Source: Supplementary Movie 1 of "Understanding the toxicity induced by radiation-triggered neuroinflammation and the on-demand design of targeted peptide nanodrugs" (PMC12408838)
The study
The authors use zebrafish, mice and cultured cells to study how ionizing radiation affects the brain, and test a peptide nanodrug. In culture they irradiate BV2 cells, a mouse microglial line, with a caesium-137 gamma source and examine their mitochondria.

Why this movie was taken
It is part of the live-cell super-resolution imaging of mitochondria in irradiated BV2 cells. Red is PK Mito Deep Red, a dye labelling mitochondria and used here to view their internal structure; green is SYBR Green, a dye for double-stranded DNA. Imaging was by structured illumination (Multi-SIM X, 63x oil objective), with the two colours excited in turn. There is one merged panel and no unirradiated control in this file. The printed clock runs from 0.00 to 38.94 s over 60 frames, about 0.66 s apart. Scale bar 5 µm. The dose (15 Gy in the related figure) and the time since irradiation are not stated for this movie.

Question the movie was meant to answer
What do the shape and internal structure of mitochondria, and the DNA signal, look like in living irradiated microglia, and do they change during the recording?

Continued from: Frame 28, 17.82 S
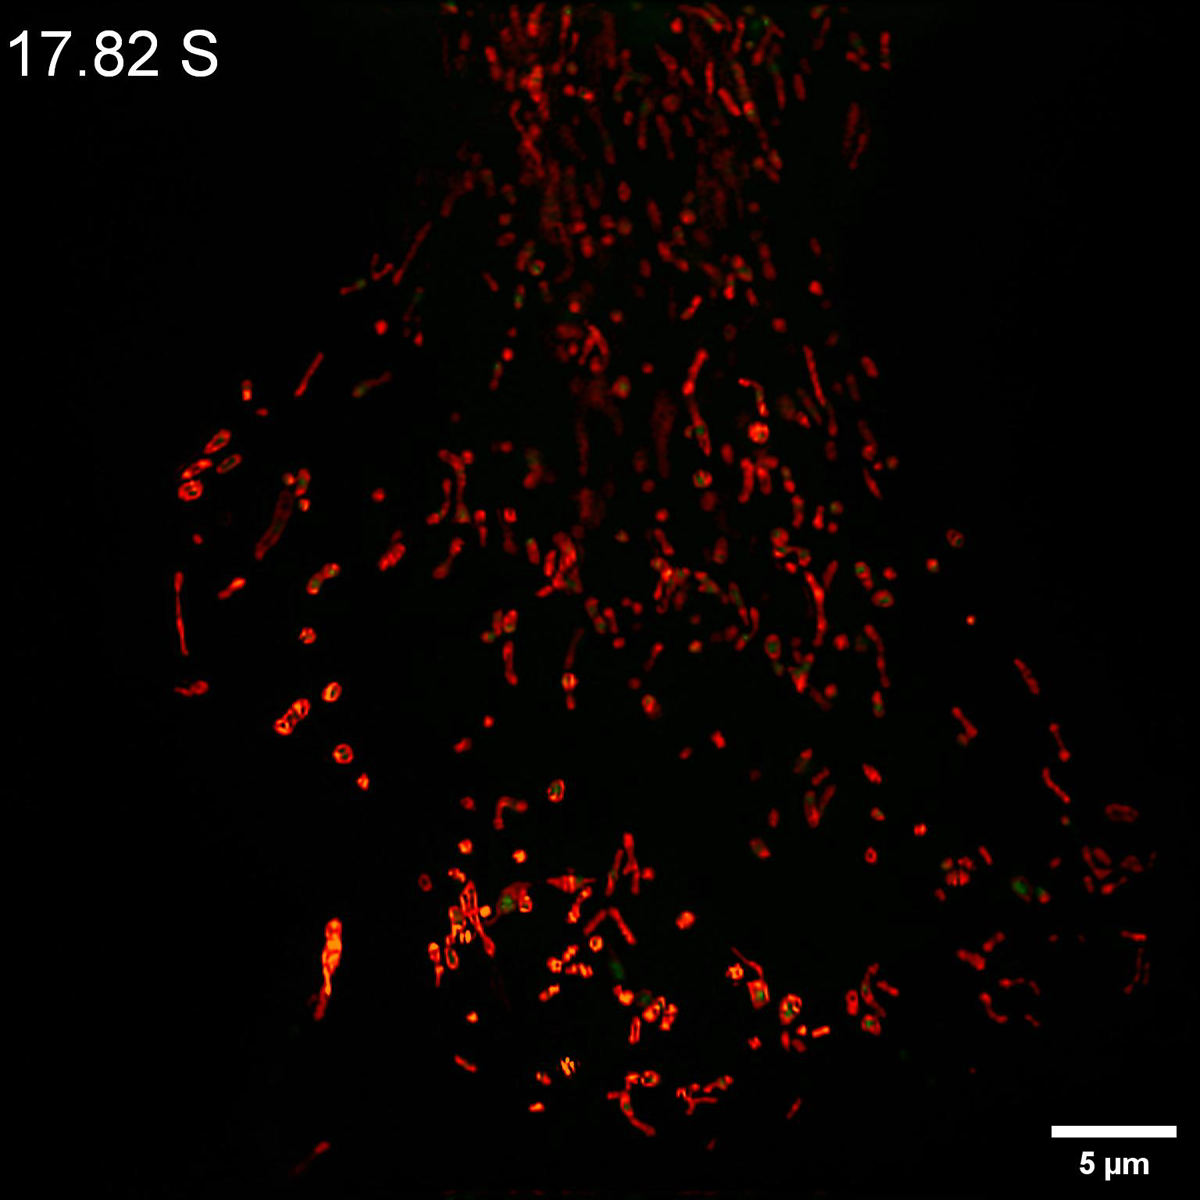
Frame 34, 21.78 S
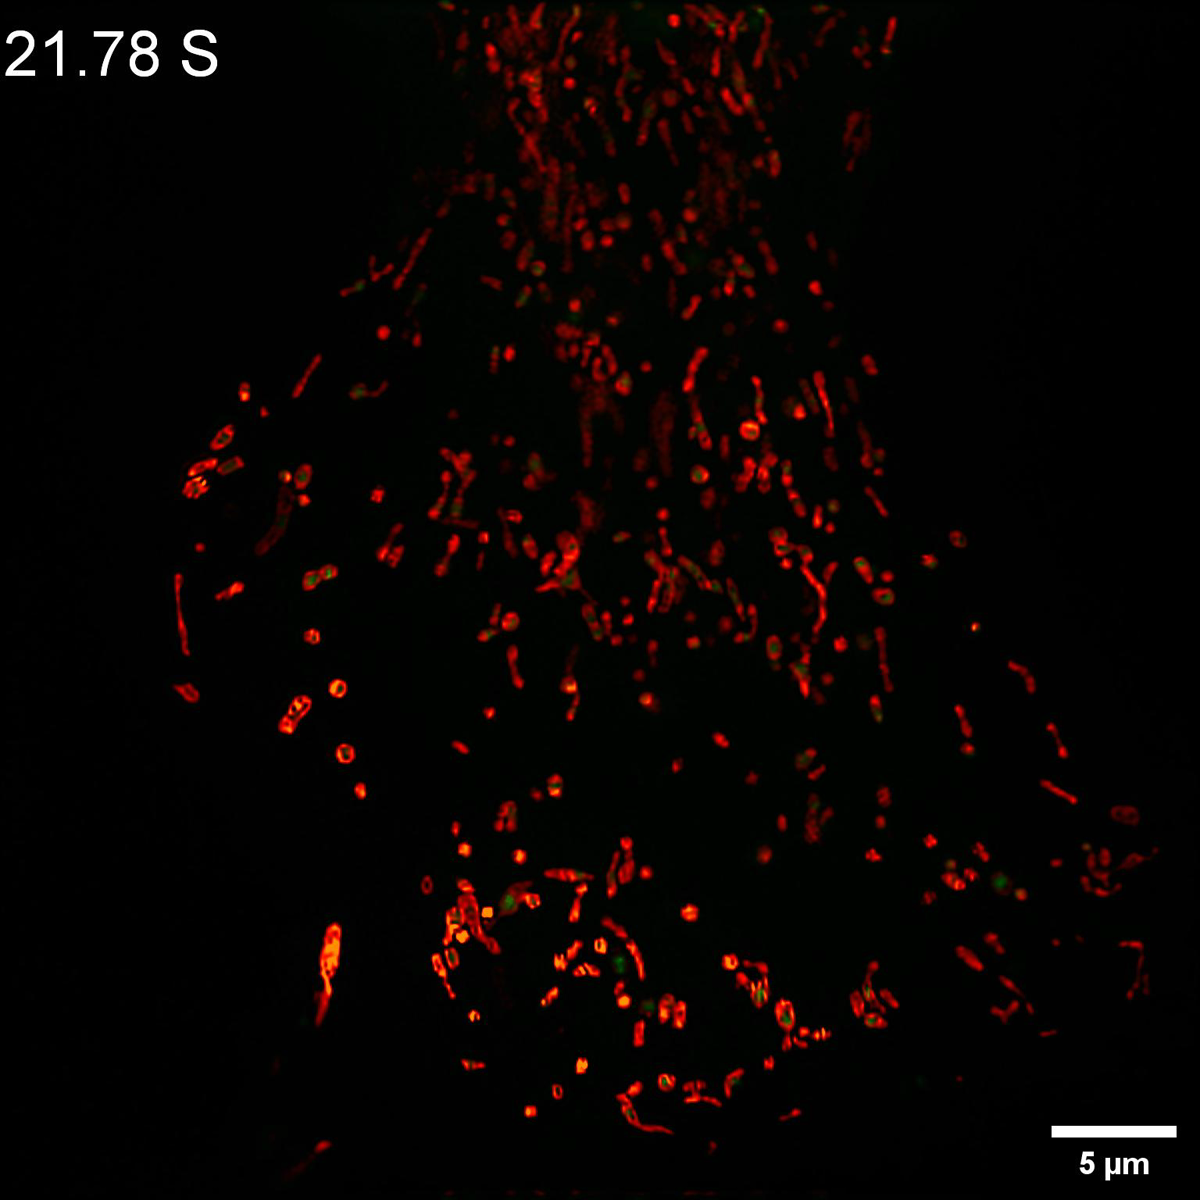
The irradiated cell now mostly bends and gathers its mitochondria, rather than moving them far. The thin rod in the central fan curls from a hook into a compact body between about 19 and 21 s, more than 2 µm from the DNA-positive mitochondrion it had crossed. Elastic recoil or motors pulling one end could drive such folding within seconds.

Near the leading edge, the V-shaped mitochondrion opens into an arc while the forked one draws its arms together. A swollen, DNA-positive mitochondrion also folds back its thin projection, so swelling has not abolished flexibility. The beaded tubule's edge-directed tail lengthens only slightly, probably because opposing pulls nearly balance.

On the lateral flank, the DNA-positive mitochondrion that rounded at about 10 s shifts with its neighbour by about 0.8 µm. Its PK Mito rim has become faint while SYBR Green remains in the middle, so it now looks like a diffuse DNA spot. This shows how DNA can appear outside mitochondria when the organelle around it has merely lost its dye, probably by depolarising. The central diffuse spot, in its dim spindle, fits the same explanation and barely moves.

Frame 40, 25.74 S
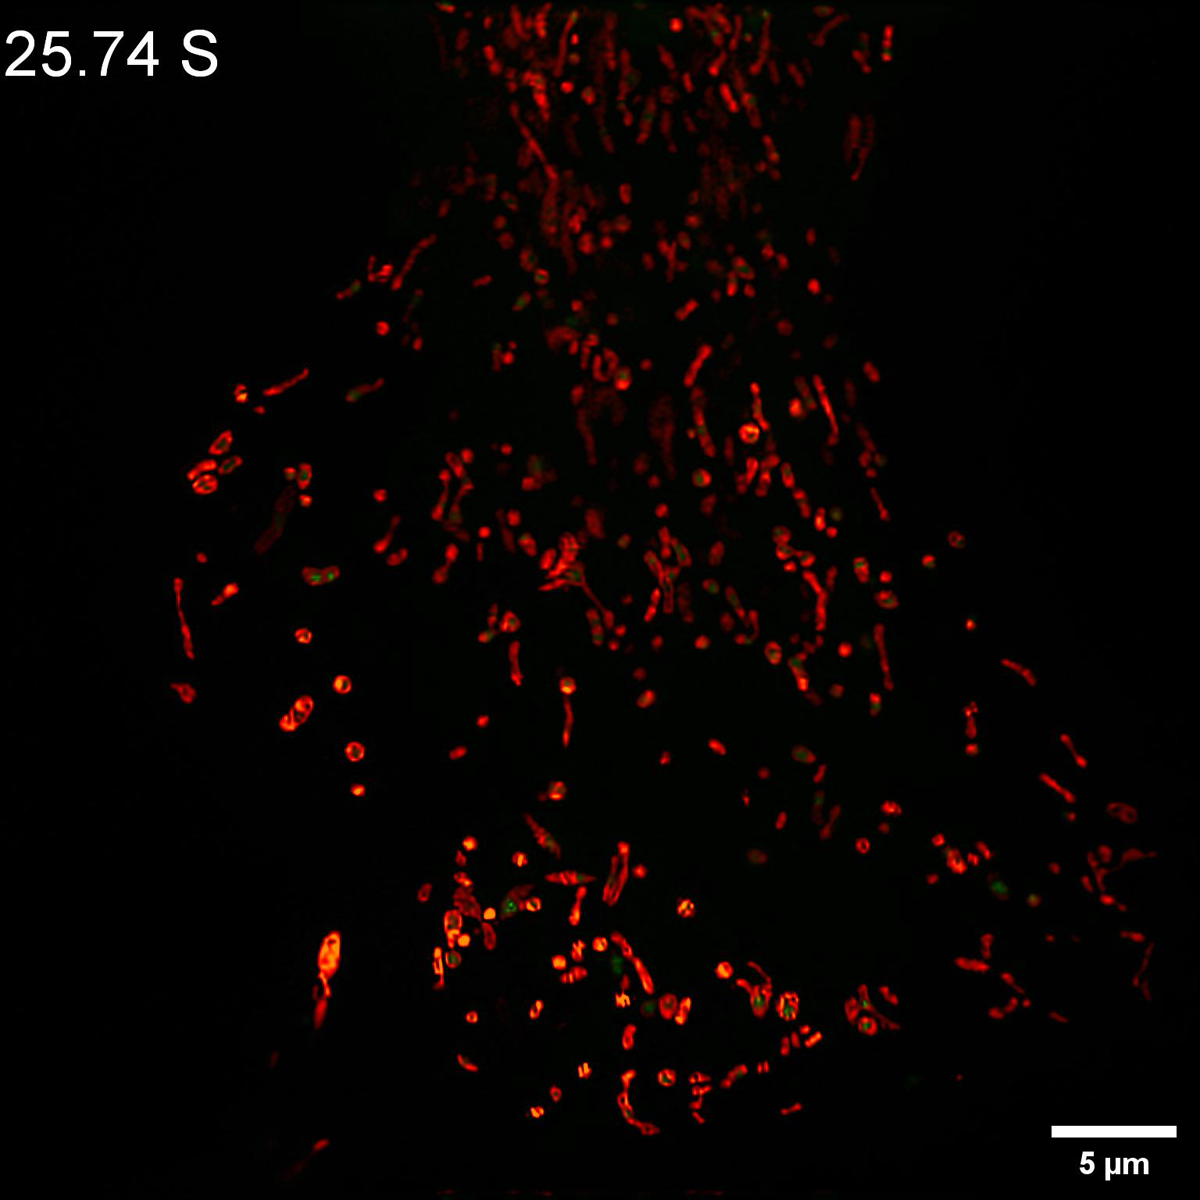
The irradiated cell's mitochondria are increasingly round: in the fan, about 42% are now less than 1.5 times as long as wide, against about 32% in the first seconds. Their number is nearly unchanged at about 145, so rods are shortening and rounding rather than dividing into more pieces. On the lateral flank a dumbbell-shaped mitochondrion shows this directly, losing most of its waist and becoming an oval with two SYBR Green foci still inside. Constriction therefore need not lead to fission. Its PK Mito signal begins to fall as it rounds. In the cluster near the leading edge, an elongated mitochondrion has become broad and pale, and a small DNA-positive oval is losing its outline.

The beaded tubule switches direction again: its thread toward the crowded region disappears while the edge-directed tail grows from about 1.3 to 2.3 µm, with the bead almost fixed. This third exchange supports opposing motors but does not tell a tethered tubule from a rod sliding past. In the central fan, a clustered, DNA-positive mitochondrion puts out a thin extension of about 2 µm, probably drawn by motors. Closer to the edge, the folded rod opens into a slanted spindle as it moves more than 1 µm. A swollen, DNA-positive mitochondrion near the edge rounds up but retains internal bands.

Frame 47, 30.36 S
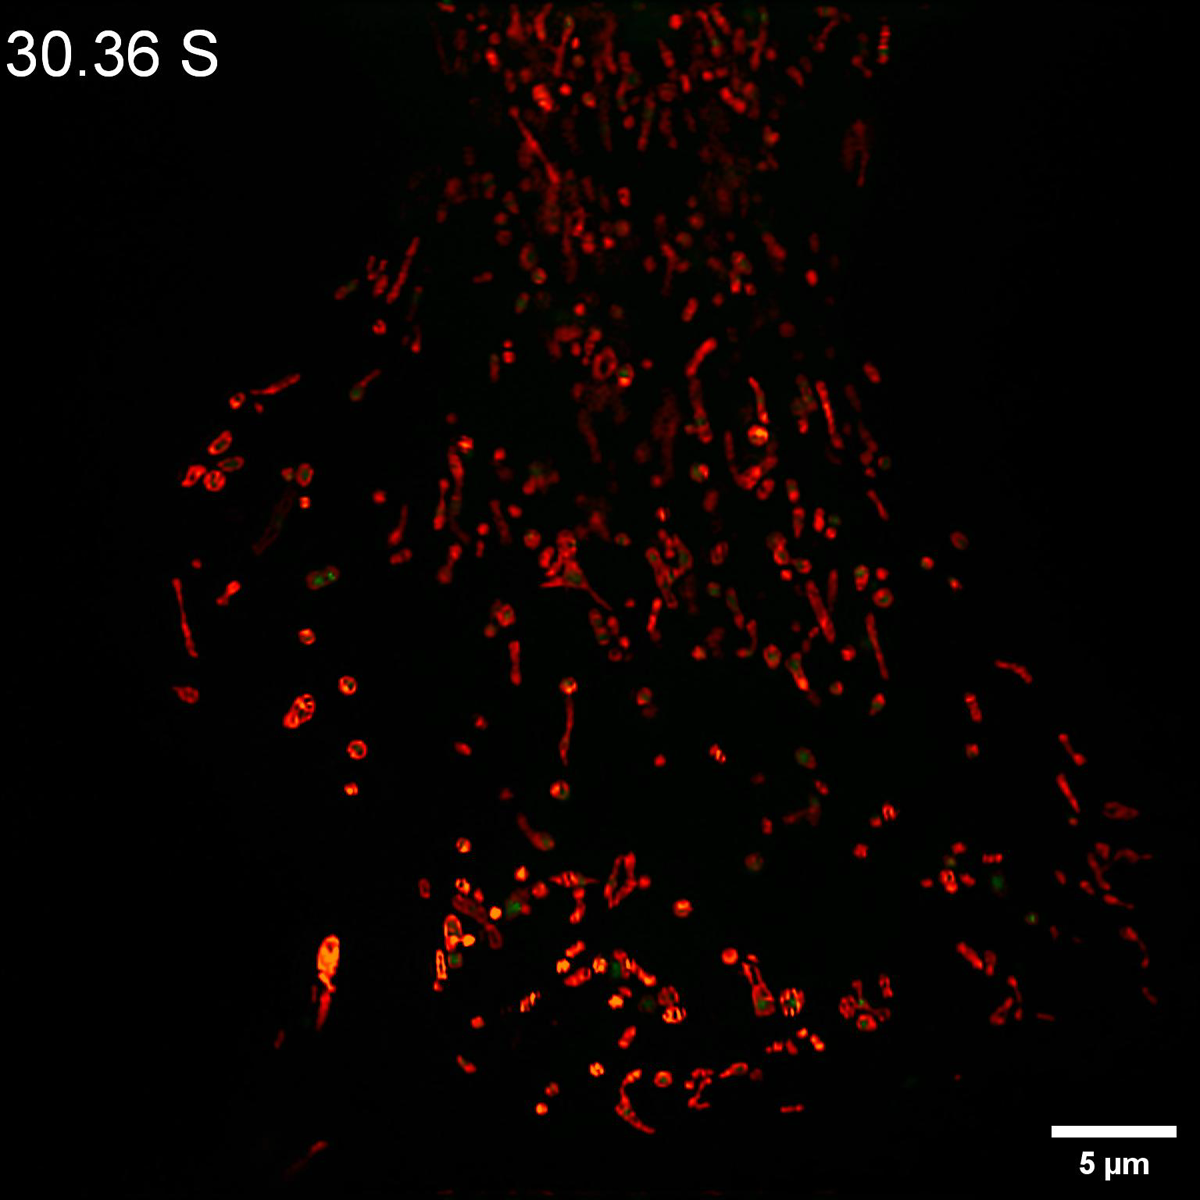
The irradiated cell keeps extending and folding its mitochondria while more of them fade. On the lateral flank, the two-focus oval has lost about half its PK Mito signal since 23 s, yet both SYBR Green foci remain distinct and in place. The DNA stays with an organelle that is probably depolarising, and paired nucleoids again need not signal imminent fission. A round DNA-positive mitochondrion on the opposite flank also starts to dim, as its larger neighbour did earlier.

The beaded tubule does not reverse this time. Its edge-directed tail lengthens from about 2.3 to 3 µm by 27.7 s and then nearly stops, now wholly on one side of the bead with a blunt upper end beside it, which favours a separate rod. The end of its track or balanced motor pull could explain the pause.

Near the leading edge, a swollen, DNA-positive mitochondrion straightens its folded projection, with SYBR Green still in the wide end. A neighbouring elongated mitochondrion broadens into an angular outline around a pale interior. That may be a loop being pulled open, so swelling is not established. The slanted spindle gathers one end into a rounded head. Another mitochondrion arches beside the central DNA spot, then compacts against it; the spot hardly moves, so this looks like contact rather than DNA transfer.

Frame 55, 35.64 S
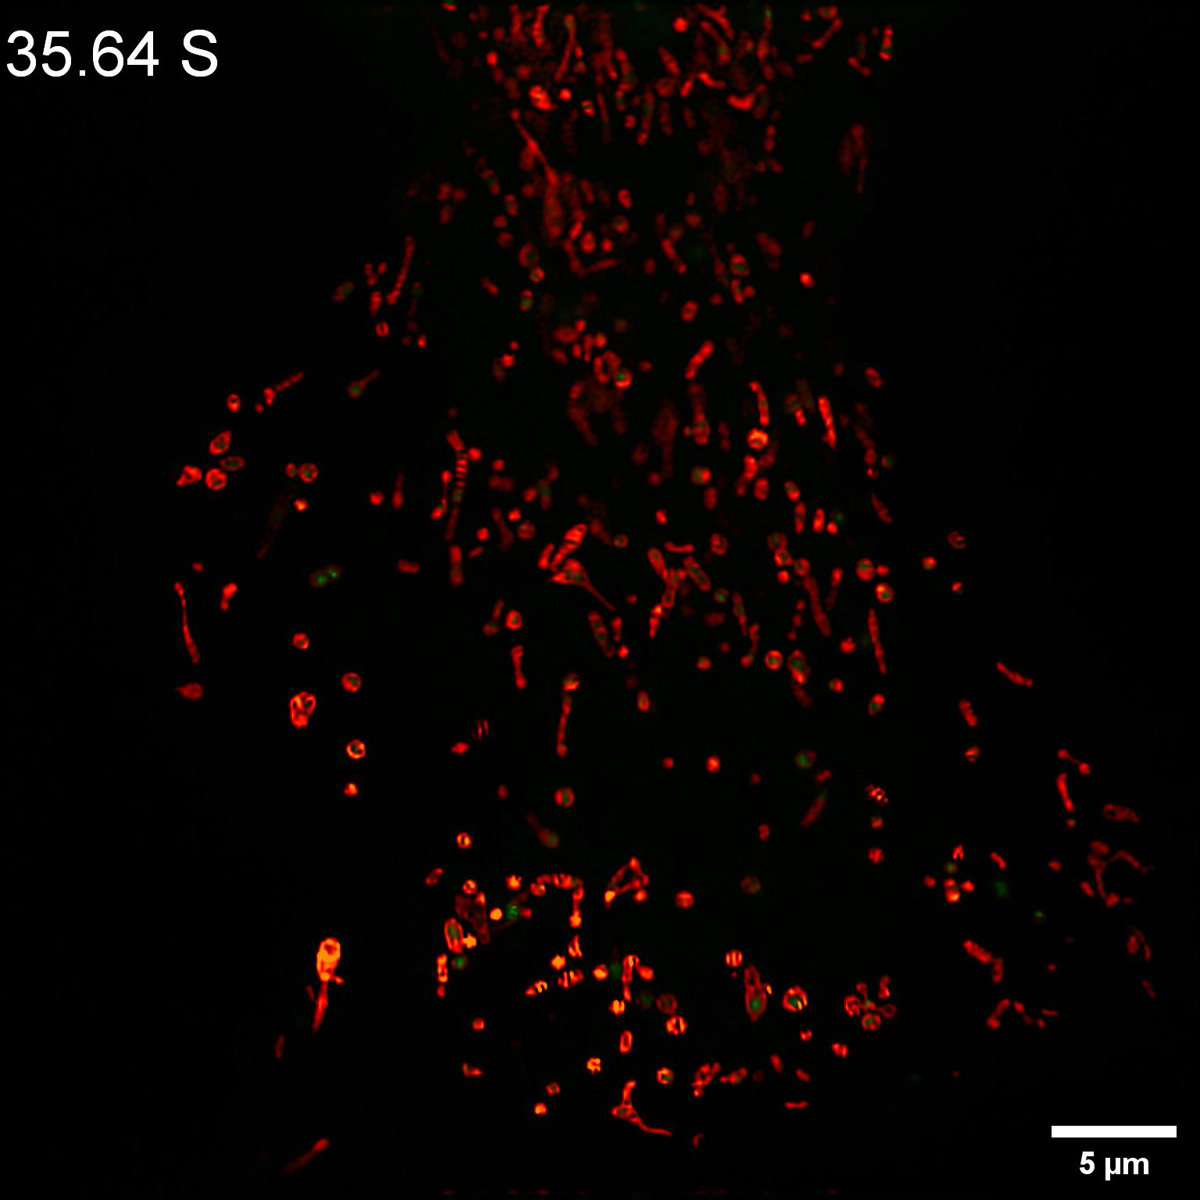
The irradiated cell is still pulling its mitochondria into new shapes, but rounding and dye loss continue. In the fan, nearly half are now close to round, against about a third at the start, without an increase in number. On one lateral flank, the DNA-positive oval has almost no PK Mito outline left and its round neighbour is fading too, while SYBR Green stays in both; the two-focus oval on the other flank follows the same course. Separate mitochondria are reaching this state at different times, which suggests that each loses its membrane potential individually.

The beaded tubule's edge-directed tail holds near 3 µm beside an almost fixed bead, so transport there has paused.

Near the leading edge, the angular mitochondrion opens into a triangular loop by about 32 s and stays that way. This favours a ring or bent tubule stretched at several points over matrix swelling. Beside it, short banded rods line up into a right-angled chain; fusion is possible, but contact would look the same. A swollen, DNA-positive mitochondrion gathers in its projection and pales, yet keeps its SYBR Green signal. The central DNA spot has only a faint streak of PK Mito left beside it, so its mitochondrion is now hard to see.

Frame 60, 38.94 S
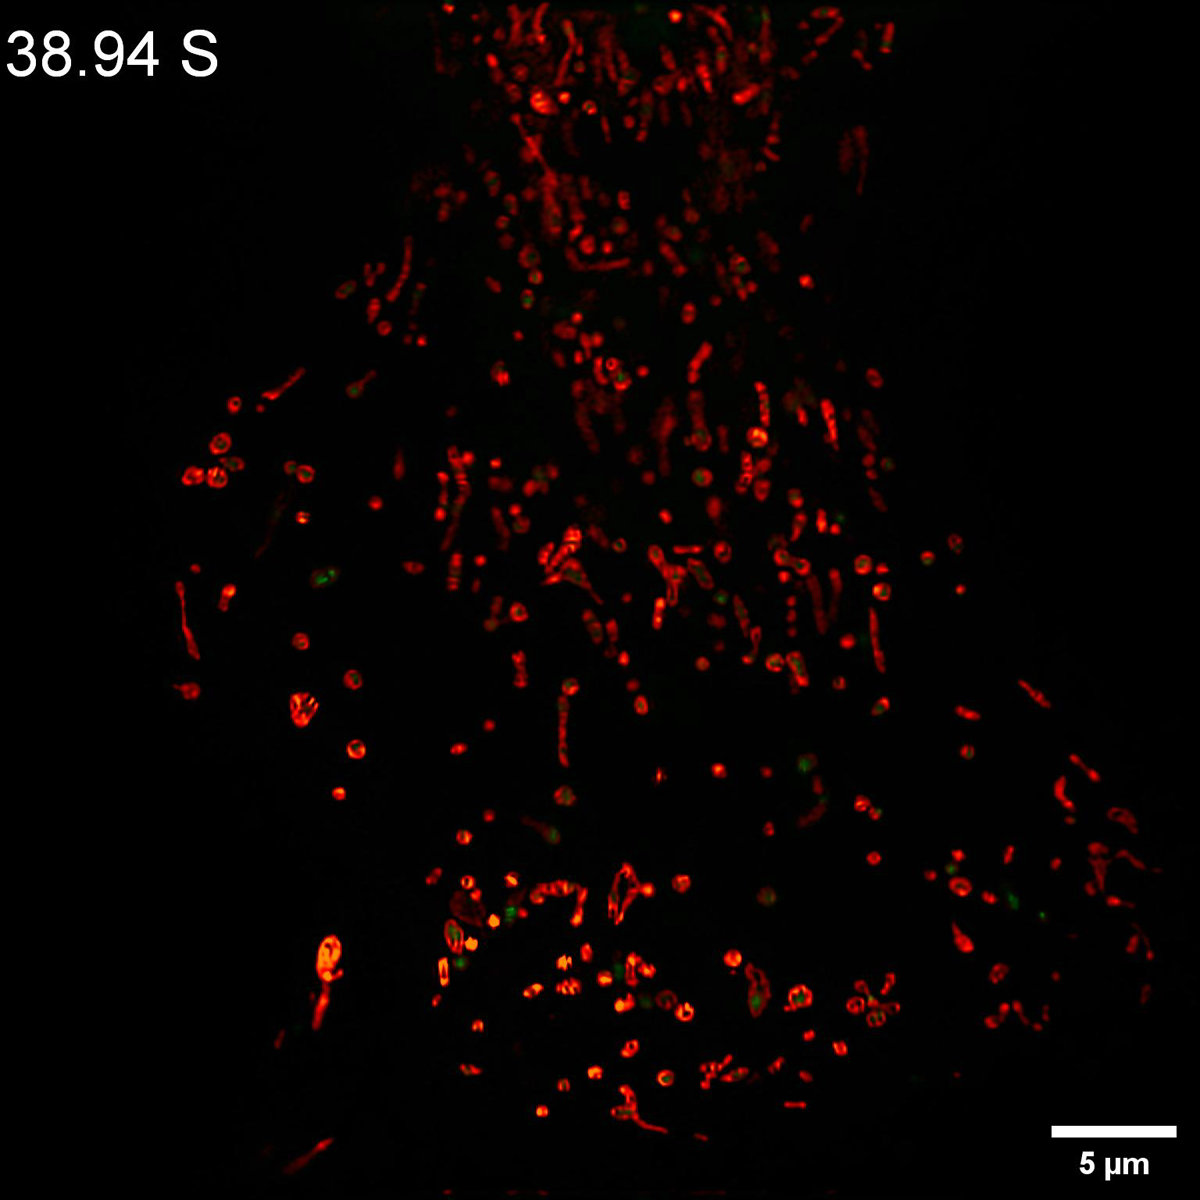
The irradiated cell ends the recording with mitochondria that still move but are rounder than at the start: in the fan about half are now close to round, against about a third at 0 s. Their number has hardly changed, so this is rounding in place rather than a wave of fission. Several also have a faint or missing PK Mito outline around DNA that stays put, most clearly the ovals on both flanks and one in the edge cluster. Depolarisation with retained DNA explains this best. The brightest SYBR Green spots have lost about half their signal, probably mainly by bleaching.

Near the leading edge, the triangular loop draws out into a narrow, pointed loop about 2.3 µm long while its centre stays open, again suggesting tension on a ring or bent tubule. The small body against its side has been a separate neighbour throughout, touching and parting, so it is not a pinched-off corner. The right-angled chain loses its lower member, favouring contact over fusion there. The beaded tubule keeps its roughly 3 µm tail.

Many mitochondria keep cristae-like bands and DNA. No fission or DNA release is established. Radiation, illumination and dye stress could each drive the rounding and dye loss, and only an unirradiated cell imaged identically could separate them.

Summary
Mitochondria in this irradiated microglial cell keep moving and changing shape for the full 39 s, probably through motors, tethers and membrane tension, but they also round up and some lose their PK Mito Deep Red. In the fan, the share less than 1.5 times as long as wide rises from about 30% to nearly 50%, mostly after 18 s, while their number stays near 145; rods therefore round up rather than divide. On the lateral flank, one tubule doubles its width between 2.6 and 5.3 s and then loses most of its signal by 20 s. Ovals on both flanks and several members of an edge cluster fade later, with SYBR Green still in place.

A thin rod and a DNA-positive mitochondrion part by 5.3 s, but they lay crossed at the start, so this was not shown to be fission. A tail of about 3 µm repeatedly shifts past a nearly fixed bead (about 9, 16 and 26 s). Chains of rods form and come apart, so much apparent joining is probably contact.

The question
The movie answers descriptively but not causally: partly. At 0.00 s, mitochondria are mostly short, some swollen and hollow; cross-bands, probably cristae, persist in many at 38.94 s, although motion during capture can imitate stripes. Shapes clearly change: 0.00 and 6.60 s bracket the tubule's swelling, and 17.82 to 38.94 s the rounding. Most DNA spots lie within or against mitochondria. Some that look isolated sit in dim mitochondria, or in ones seen to lose their dye, so release is not shown. The brightest SYBR Green spots halve, probably by bleaching; a related dye, SYBR Gold, bleached by a third over 100 structured-illumination frames (PMC6143240). Overall PK Mito brightness is constant to within about 2% from first to last frame, as if corrected for bleaching, so only differences between mitochondria are informative. The paper's second movie is also of irradiated cells. Without an unirradiated control, dose or time after irradiation, radiation cannot be separated from baseline variation or imaging stress.

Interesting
1. Single mitochondria swell or round and then lose PK Mito signal while close neighbours stay bright and sharp. The dye accumulates with membrane potential (PMC8161535), so depolarisation or membrane failure is likely. Confidence: dimming high, cause moderate to low. Test with a second potential reporter, a potential-independent matrix protein, z-stacks and a TFAM label.

2. The population rounds progressively without becoming more numerous. Light alone makes mitochondria swell and round during super-resolution imaging, although PK Mito dyes were designed to reduce this (PMC8161535); here SYBR Green and its excitation, or continuing radiation injury, could contribute. Confidence: high for rounding in the fan, low for cause. Test by counting shapes in irradiated and control cells at several light doses, with and without SYBR Green.

3. The bead's alternating tails keep a constant total length, suggesting a rod moved both ways past a stationary round mitochondrion, or one tubule slipping past a tether. Confidence: high for the exchange, low for the mechanism. Test by imaging microtubules and ER, inhibiting kinesin or dynein, and photoactivating part of the matrix to test continuity.

